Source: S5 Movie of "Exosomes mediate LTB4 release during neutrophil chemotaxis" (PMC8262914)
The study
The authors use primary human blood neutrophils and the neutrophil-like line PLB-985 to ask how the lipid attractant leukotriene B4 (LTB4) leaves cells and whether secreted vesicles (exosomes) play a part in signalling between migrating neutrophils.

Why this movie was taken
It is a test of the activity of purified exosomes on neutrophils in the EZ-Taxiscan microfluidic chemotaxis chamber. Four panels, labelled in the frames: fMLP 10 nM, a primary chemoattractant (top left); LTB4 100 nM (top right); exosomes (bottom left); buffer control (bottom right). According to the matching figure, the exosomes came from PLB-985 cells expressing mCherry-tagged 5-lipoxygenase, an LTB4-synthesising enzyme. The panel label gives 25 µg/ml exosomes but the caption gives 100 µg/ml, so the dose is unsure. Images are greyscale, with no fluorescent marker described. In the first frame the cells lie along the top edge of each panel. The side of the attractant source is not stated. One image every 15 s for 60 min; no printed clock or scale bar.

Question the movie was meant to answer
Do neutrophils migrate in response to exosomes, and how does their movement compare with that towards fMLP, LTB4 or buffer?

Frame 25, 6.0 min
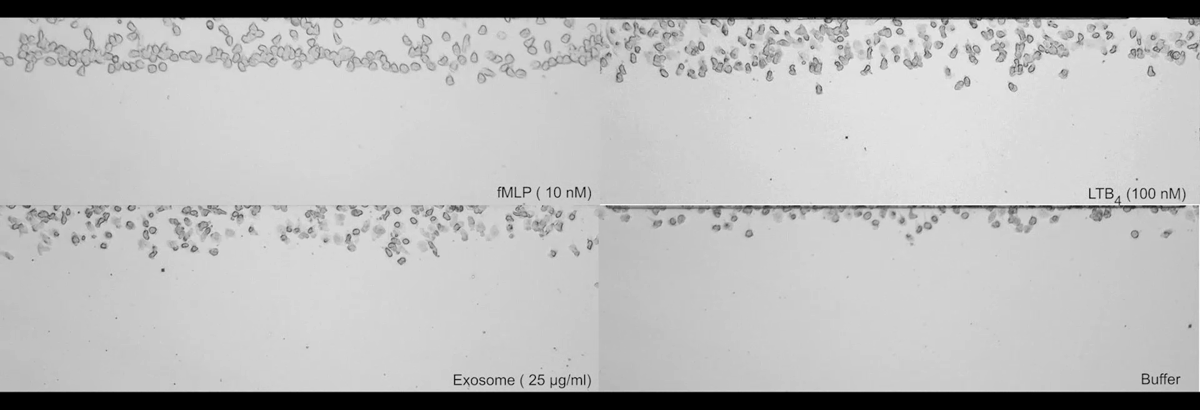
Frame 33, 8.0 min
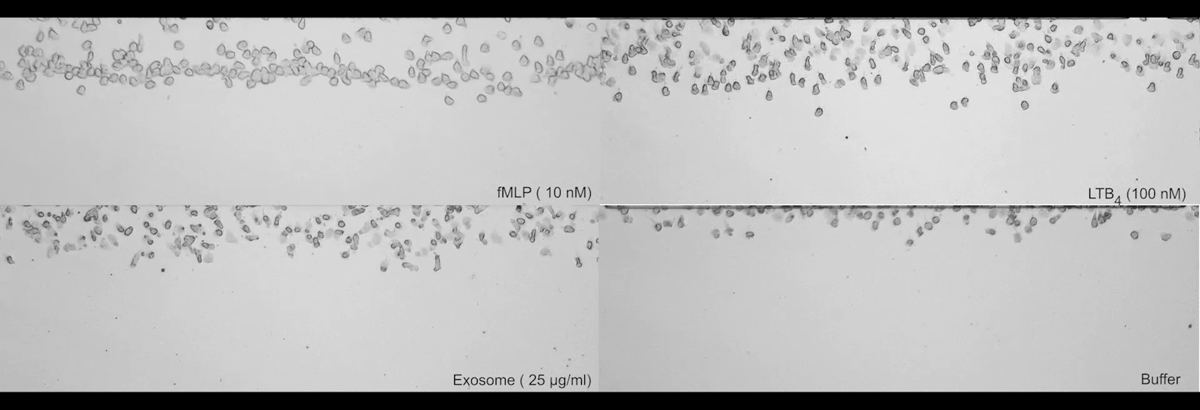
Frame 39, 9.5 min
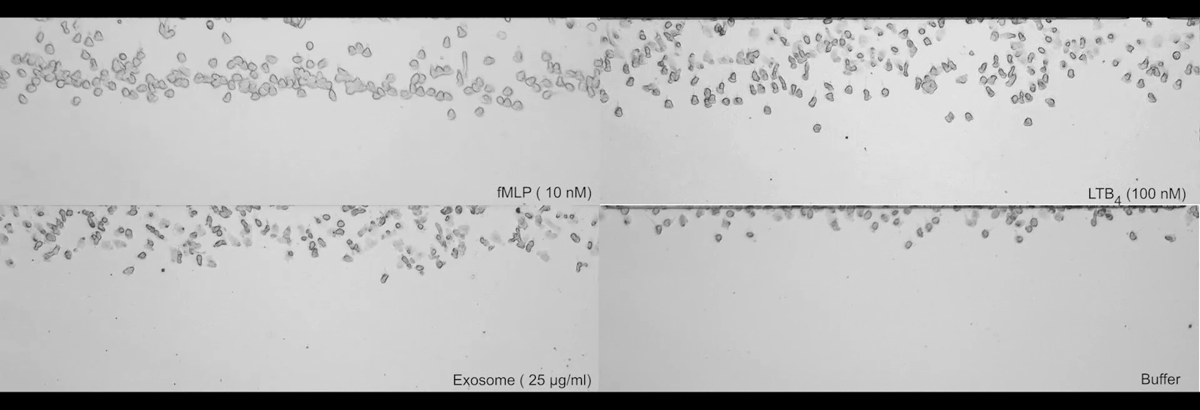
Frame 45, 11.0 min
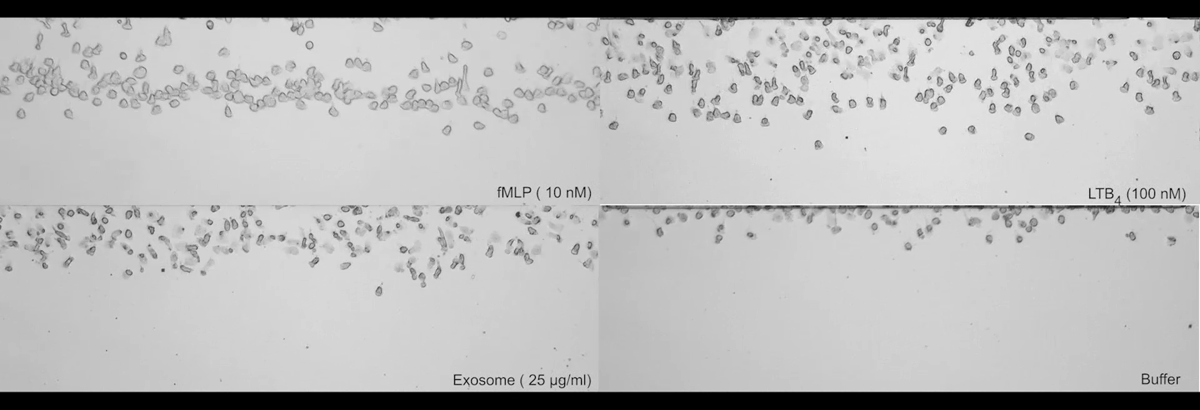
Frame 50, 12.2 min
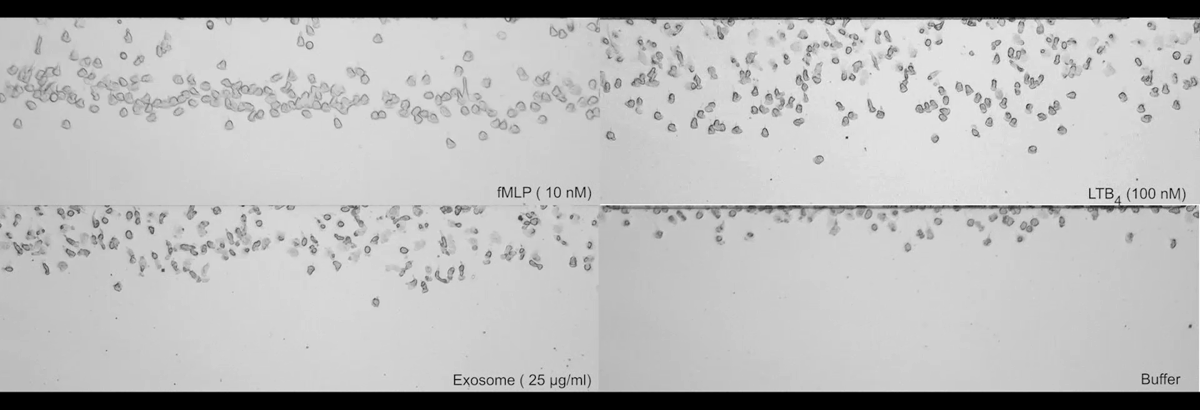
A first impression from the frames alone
The fMLP band behaves like a travelling wave that refocuses itself, possibly steering by a gradient the cells carve. Frames: the fMLP cells form a band a few cells deep, cross the channel over about 20 min without smearing out, and tighten again into a beaded front row around 24-29 min. The ground behind is nearly empty, and several cells left there become slow, round or tethered. Independent cells with varied speeds in a fixed gradient should spread out, as the LTB4 cells do. Established: neutrophils carry surface peptidases, including CD10/neprilysin, that can cleave formyl peptides. Inference: cells may remove fMLP locally, so the gradient is steepest at the band and weak behind it, which would keep the band tight and strand late cells. LTB4 relay, adhesion or synchronous release remain alternatives. Against it, one straggler kept pace and late stragglers still point forward.

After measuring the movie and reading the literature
Neutrophil band is real, but not self-refocusing
In one chamber, neutrophils heading for fMLP crossed as a compact band, but the band widened about as much as expected from cells with different speeds, and late cells eventually followed at the band's own pace, so the movie gives no good evidence that the cells sharpen or carve the gradient.

No movie opened images fMLP or blocks its breakdown, so mechanism is untested; what can be tested is whether the band behaves as if it focuses itself.

Neutrophils facing 10 nM fMLP leave the wall together and cross as a band, in the one such chamber filmed. Its peak is several times denser than the ground behind and can be followed for about 25 min. That part of the first reader's note is right.

The claim that it keeps its width and then tightens is not. The band widens from 30 to about 50 px between frames 31 and 103, mostly by frame 55. It narrows only at frames 111-119, as its front slows and leaves view and total signal falls. The beaded row is a local patch; neighbouring columns are broad or split.

In a self-focusing band, rear cells catch up with front cells. In tracked groups of 28-38 cells, position and later displacement are positively related in 4 of 5 windows, as in LTB4; the exception is -0.13 at frames 41-71. A simple simulation of independent cells predicts similar behaviour, while focusing at 0.1/min predicts clear negative correlation and no widening. Against me, the measured band is a little narrower than the simulated independent one by frame 95, and late in-band speed slopes are near zero. Weak early cohesion is therefore not excluded.

Cells stranded by depletion should be slow or aimless. Speed does fall with distance behind the band at frames 46-85 (rho -0.29, -0.56), which sorting by persistent speed would also give. By frames 106-125 the relation is gone (rho -0.005, n=130), and mobile stragglers move straight at band pace. That meets the first reader's own refuting condition, at late times only. Leaders ahead of the band slow too (6.0 to 3.4 px/min; n=27, 12), which a zone carved behind cannot explain. Why cells slow is not shown.

Bands also appear towards LTB4 in S6 and, in 3 of 6 panels, at 1 µM fMLP in S9, but in 0 of 6 panels at 1 nM fMLP (S8) and 0 of 2 exosome panels (S7). Banding is not special to fMLP, and starting load alone does not explain it.

The paper plots tracks, mean speeds and chemotaxis indices. Depletion waves are established in Dictyostelium and macrophages. This movie does not add neutrophils to that list. A cleavage-resistant agonist and a density series would settle it.

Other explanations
1. Self-carved fMLP gradient, about 10%. For: speed falls behind the band at f46-85 (rho -0.29, -0.56); depletion waves are known in other cells. Against: no relation at f106-125 (rho -0.005, n=130); mobile stragglers keep straightness 0.85-0.96 over f66-125; leaders slow too; LTB4 in S6 also bands, and CD10/neprilysin is not expected to act on LTB4 (established knowledge), though other LTB4 removal is possible.
2. LTB4/exosome relay holding the band, about 10%. For: the paper's theme. Against: Rab27a sh3 cells, a knockdown with less exosome release per the paper, still form an early band in 1 chamber. No fMLP plus BLT1-blocker chamber, so untested.
3. Adhesion or crowding, about 5%, for the local beaded patch: dense SMPD2 sh2 cells make a solid front at 1 µM.
4. Cell load, about 5% as the sole cause: sparse S9 Rab27a sh1 disperses, but S5 LTB4, with similar or higher occupancy (0.154-0.167 against 0.134-0.162 at matched leading edges), keeps a broad rear. Against a sharp contrast: S5 LTB4 does show a faint leading ridge.

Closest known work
Nearest: PMC4794234 (passages read), Tweedy 2016. Dictyostelium degrading folate form a dense directed front, with undirected cells behind; folate measured near zero behind. Same: dense front, sparse rear. Differs: here cells behind stay directed and no attractant was measured.
PMC13061319 (passages read), 2026: macrophages deplete uniform and imposed C5a gradients and form a front wave. Depletion shown there, not here.
PMC5988668 (abstract only): E. coli bands stay coherent by spatial sorting; here leaders gain or hold.
PMC7066204 (abstract only): theory.
PMC8262914 (source, opened): same movie, tracks only.
Left as new: only that fMLP neutrophils form a widening band in this chamber, which needs no new mechanism.

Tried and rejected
Coarse texture mask including wall row and label gave useless widths. Leading-edge alignment failed in most S8/S9 panels from flicker and early noise; only S5/S6 rows are used. S9 S2/R3 profiles are flicker-affected and judged by eye. Ridge velocity after f85 exceeds tracked cell velocity (4.6-4.9 against 3-4 px/min), so tracked band cells were used for comparison. SD of 17 long tracks mixed end times; replaced by a check. Central-window SD growth is not diagnostic alone, since it also occurs with weak focusing. The simulation used approximate parameters from these tracks, and its second-window correlation was not restricted to 25 px as the data were; it is a guide, not a fit.

